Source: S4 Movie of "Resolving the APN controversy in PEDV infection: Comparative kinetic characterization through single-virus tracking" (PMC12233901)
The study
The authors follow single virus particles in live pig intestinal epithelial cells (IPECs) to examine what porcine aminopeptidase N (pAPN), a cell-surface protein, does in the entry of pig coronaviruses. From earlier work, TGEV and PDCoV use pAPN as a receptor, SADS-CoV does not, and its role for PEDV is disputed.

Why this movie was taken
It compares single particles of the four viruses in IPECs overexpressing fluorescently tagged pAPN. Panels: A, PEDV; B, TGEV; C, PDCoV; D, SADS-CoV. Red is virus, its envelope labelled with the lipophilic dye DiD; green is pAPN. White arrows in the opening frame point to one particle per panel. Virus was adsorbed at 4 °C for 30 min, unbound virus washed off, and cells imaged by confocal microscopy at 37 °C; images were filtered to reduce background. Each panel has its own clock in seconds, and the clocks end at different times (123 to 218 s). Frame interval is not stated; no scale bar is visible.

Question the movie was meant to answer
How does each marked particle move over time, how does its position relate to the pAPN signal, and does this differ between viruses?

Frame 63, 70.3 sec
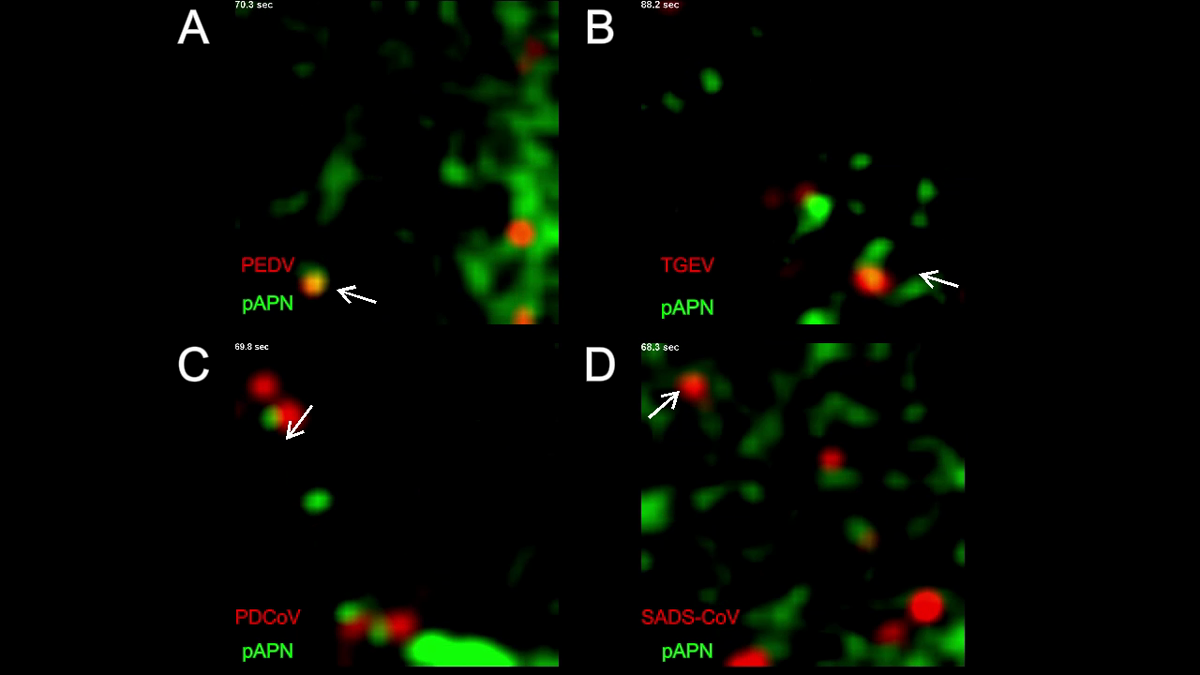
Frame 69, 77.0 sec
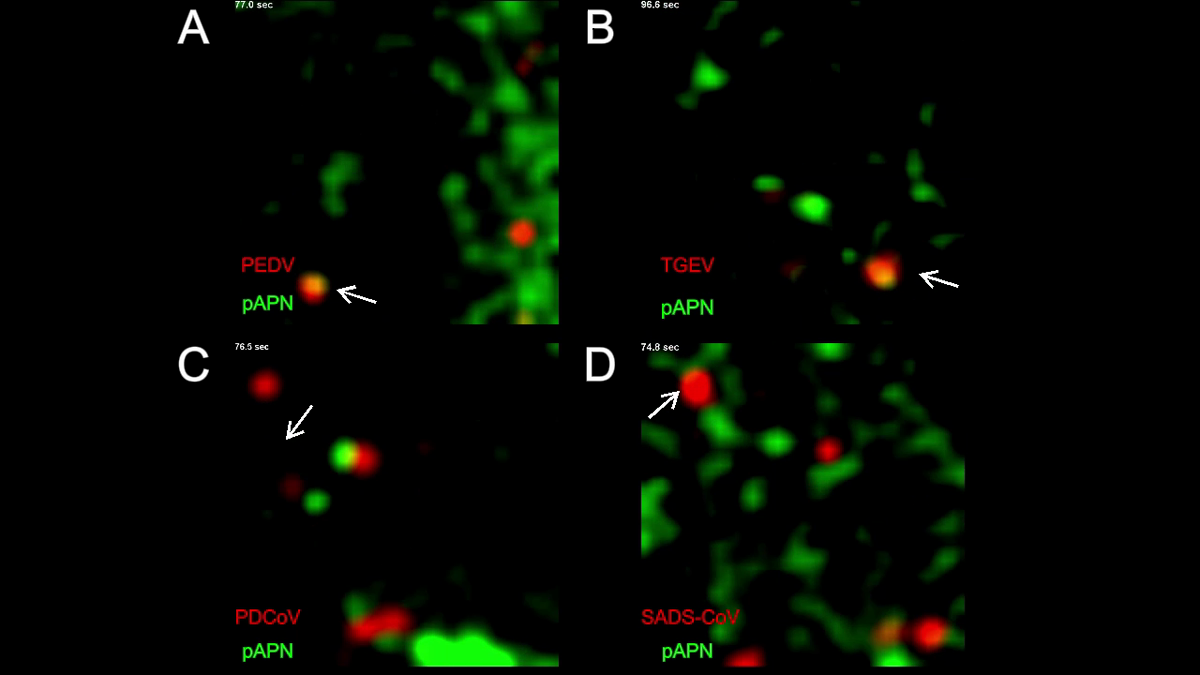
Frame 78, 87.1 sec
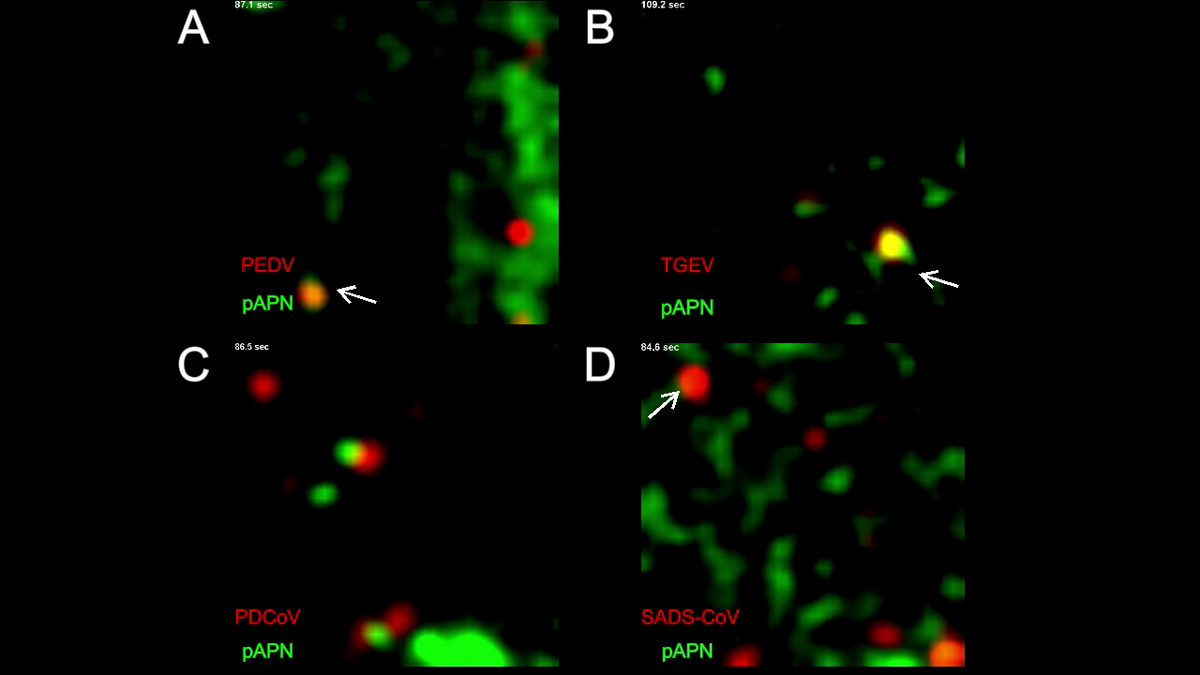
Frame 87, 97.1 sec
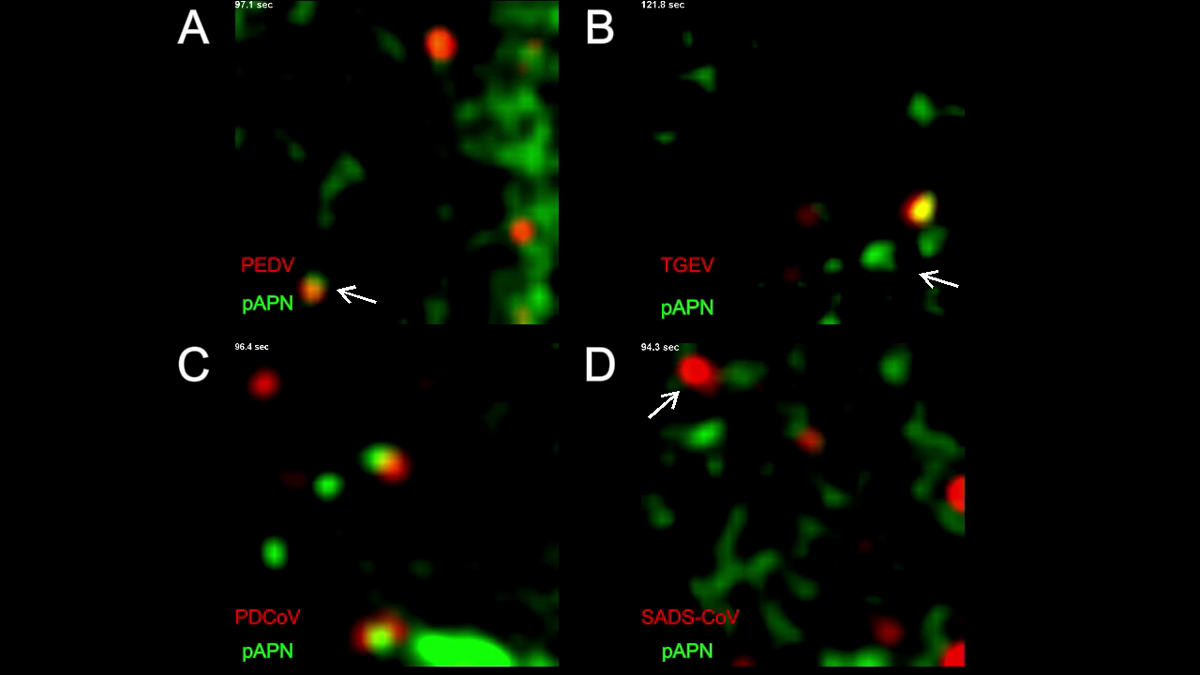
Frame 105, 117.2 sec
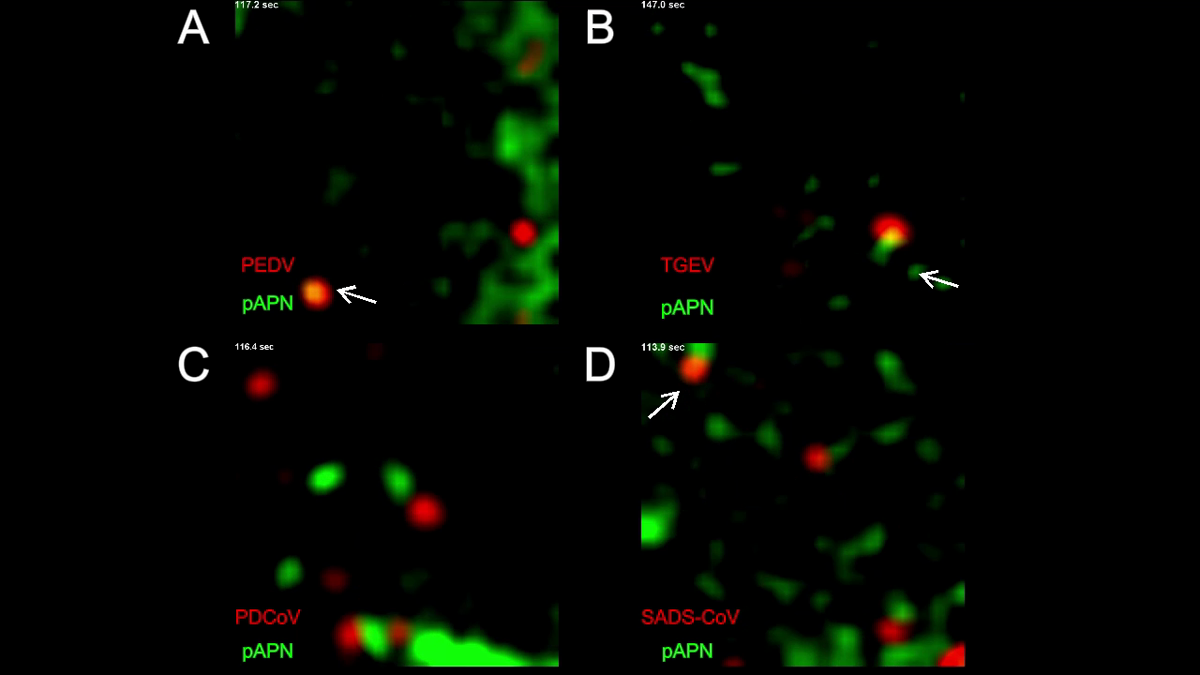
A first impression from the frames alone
TGEV-associated pAPN goes from strands to a compact spot, then to a one-sided tail, then is lost. Seen: early pAPN around the virus is branched and extends beyond it. From about frame 69 the attached strands are gone, and in frames 75-92 pAPN is often concentrated within the viral outline as the particle moves. In frames 98-105 it sits on one flank and projects beyond the virus, is weak by frame 109, and is absent at frame 115. Established: sorting endosomes can segregate cargo into tubules. Inference: the order resembles surface membrane, uptake into a compact carrier, receptor sorting into a tubule, and separation. No endocytic marker is present, and pAPN flickers throughout (it is weak at frame 81, for example), so the ordering may be accidental.

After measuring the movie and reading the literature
Receptor "tail" on virus matches a separate patch
One tracked pig coronavirus does lose its receptor signal around the time it moves off, but the staged "strands, spot, tail" order is weak, and the tail lies where a receptor patch was already visible before the virus arrived.

The tracked TGEV particle begins in a thick, restless mesh of pAPN and ends nearly bare, moving fast. The first reader saw four ordered stages and proposed uptake, then sorting of receptor into a tubule. The decisive tests (endosome markers, surface access, blind scoring of many tracks) cannot be run here. Of the four stages, only loss stands up well, in one particle.

The movie repeats each image about three times, so the claim rests on about 18 real images 4.2 s apart. pAPN joined to the virus is larger early (median 765 px against 435 px), but the difference is marginal (p = 0.06), and unrelated pAPN structures shrink over the same period. Early images can be compact (frames 13, 52, 55) and 'compact' images can have strands (frames 73, 79).

The tail is visible: at frames 100-106 the green centre sits 9-10 px to one side. But its site was already green in 4 of 4 tested earlier images with the virus away, and green again at frame 115 after it left. A random nearby site would pass this test 7% of the time, the patch flickers, and a time-swapped control did not reproduce the tail exactly. So contact with a separate patch is the better reading, not a proven one. Core pAPN had already fallen from 247 to 87 by frame 97, before the tail, and what remains at frame 112 is centred, which also speaks against tail formation as the route of loss.

The loss is real in this export: red stays at 217-236 while green falls. Focus or fading may add to the end, since red dims from frame 115 and panel green declines. The paper shows the particle in Fig 5F, including a tail image at 143 s, and plots the pAPN fall in Fig 5G without discussing it.

The full order appears in 0 of 3 other marked TGEV tracks. S5B has a trailing green lobe at frames 61-82 but keeps signal; S2A gains and loses pAPN repeatedly; S2B leaves with almost no pAPN. PDCoV in panel C parts plainly: the virus moves about 190 px over frames 97-112 while its pAPN spot ends about 5 px from where it began, after following the virus briefly (about 14 px).

Across 7 marked tracks, clear parting is seen in 3, including 2 of 4 TGEV. The modest remaining lead is that receptor is sometimes left behind at departure. Where in the cell, and why, is untested; nothing here specifically supports endosomal sorting.

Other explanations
1. Endosomal sorting of pAPN into a tubule (first reader): about 0.08. FOR: one-sided green, then loss; tubule fission before endosome movement is known (PMC3091875). AGAINST: tail site green beforehand (5 of 5, though chance is 0.068); pAPN falls before the tail; green recentres at frame 112; order in 0 of 3 other TGEV tracks. Needs Rab/retromer markers; not available.
2. Receptor left behind at departure: about 0.22, partly compatible with the best explanation. FOR: TGEV S2B, pAPN-specific green 45 at frame 103, then 2, 0, 0, 0 at frames 106-115, with a pAPN body remaining; PDCoV panel C parts from its spot. AGAINST: S5B, S2A and PEDV S4A keep or regain green during movement.
3. Focus change, filtering or fading as the main cause of loss: about 0.1. FOR: panel-wide green falls with time (rho -0.61); images were filtered; red dims from frame 115. AGAINST: red holds at 217-236 to frame 112 while core green falls by more than half.
4. Channel time lag: unlikely. The 9-px offset occurs when the virus moves about 3-10 px per image, and the direction does not follow its motion.
5. Acid quenching of GFP: unlikely. pEGFP-C1 puts the tag at the N terminus; APN is a type II membrane protein (established), so the tag should face the cytosol. The suggested lumenal pH or surface-quencher test would need an ectodomain tag.

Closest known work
Nearest: PMC12233901 (opened; source). Same particle; plots pAPN loss at the movement burst (Fig 5F-G). Left as new: only the shape description and the observation that the tail site was green beforehand; neither is an established mechanism.
PMC3091875 (opened, passages): recycling tubules are cut from endosomes before acidification and movement. Same as the proposed order in principle; no virus or APN.
PMC8092227 (opened, passages): PEDV single-virus tracking with clathrin and caveolin; slow then fast directed movement; passages read show no receptor channel.
PMC4488714 (opened by keyword): review of virus-receptor dynamics; my dissociation/recycling terms hit only its reference list.
PMC11359012 (opened by keyword): SARS-CoV-2 VLP internalization kinetics; passages seen do not follow a tagged receptor leaving the particle.
PMC9231623 (not opened; abstract): neuropilin-1 sorting by ESCPE-1.
Eight searches returned no paper describing this pAPN sequence.

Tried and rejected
Early strands versus later compact spot: borderline, confounded by falling panel-wide green, exceptions both ways. Time-swapped control: did not settle the tail, and partly goes against the patch reading. Random-site null: run after the first draft; nearby chance 0.068, so the patch claim was softened. Automatic S2B tracking locked onto label text, and S2A tracking failed after about frame 142; those numbers were discarded. S2B departure was re-measured with hand-set centres, S2A judged by eye. S5B numbers near its large green bodies and after about frame 100 are unreliable. S1 and S3 were not opened because they contain no TGEV.

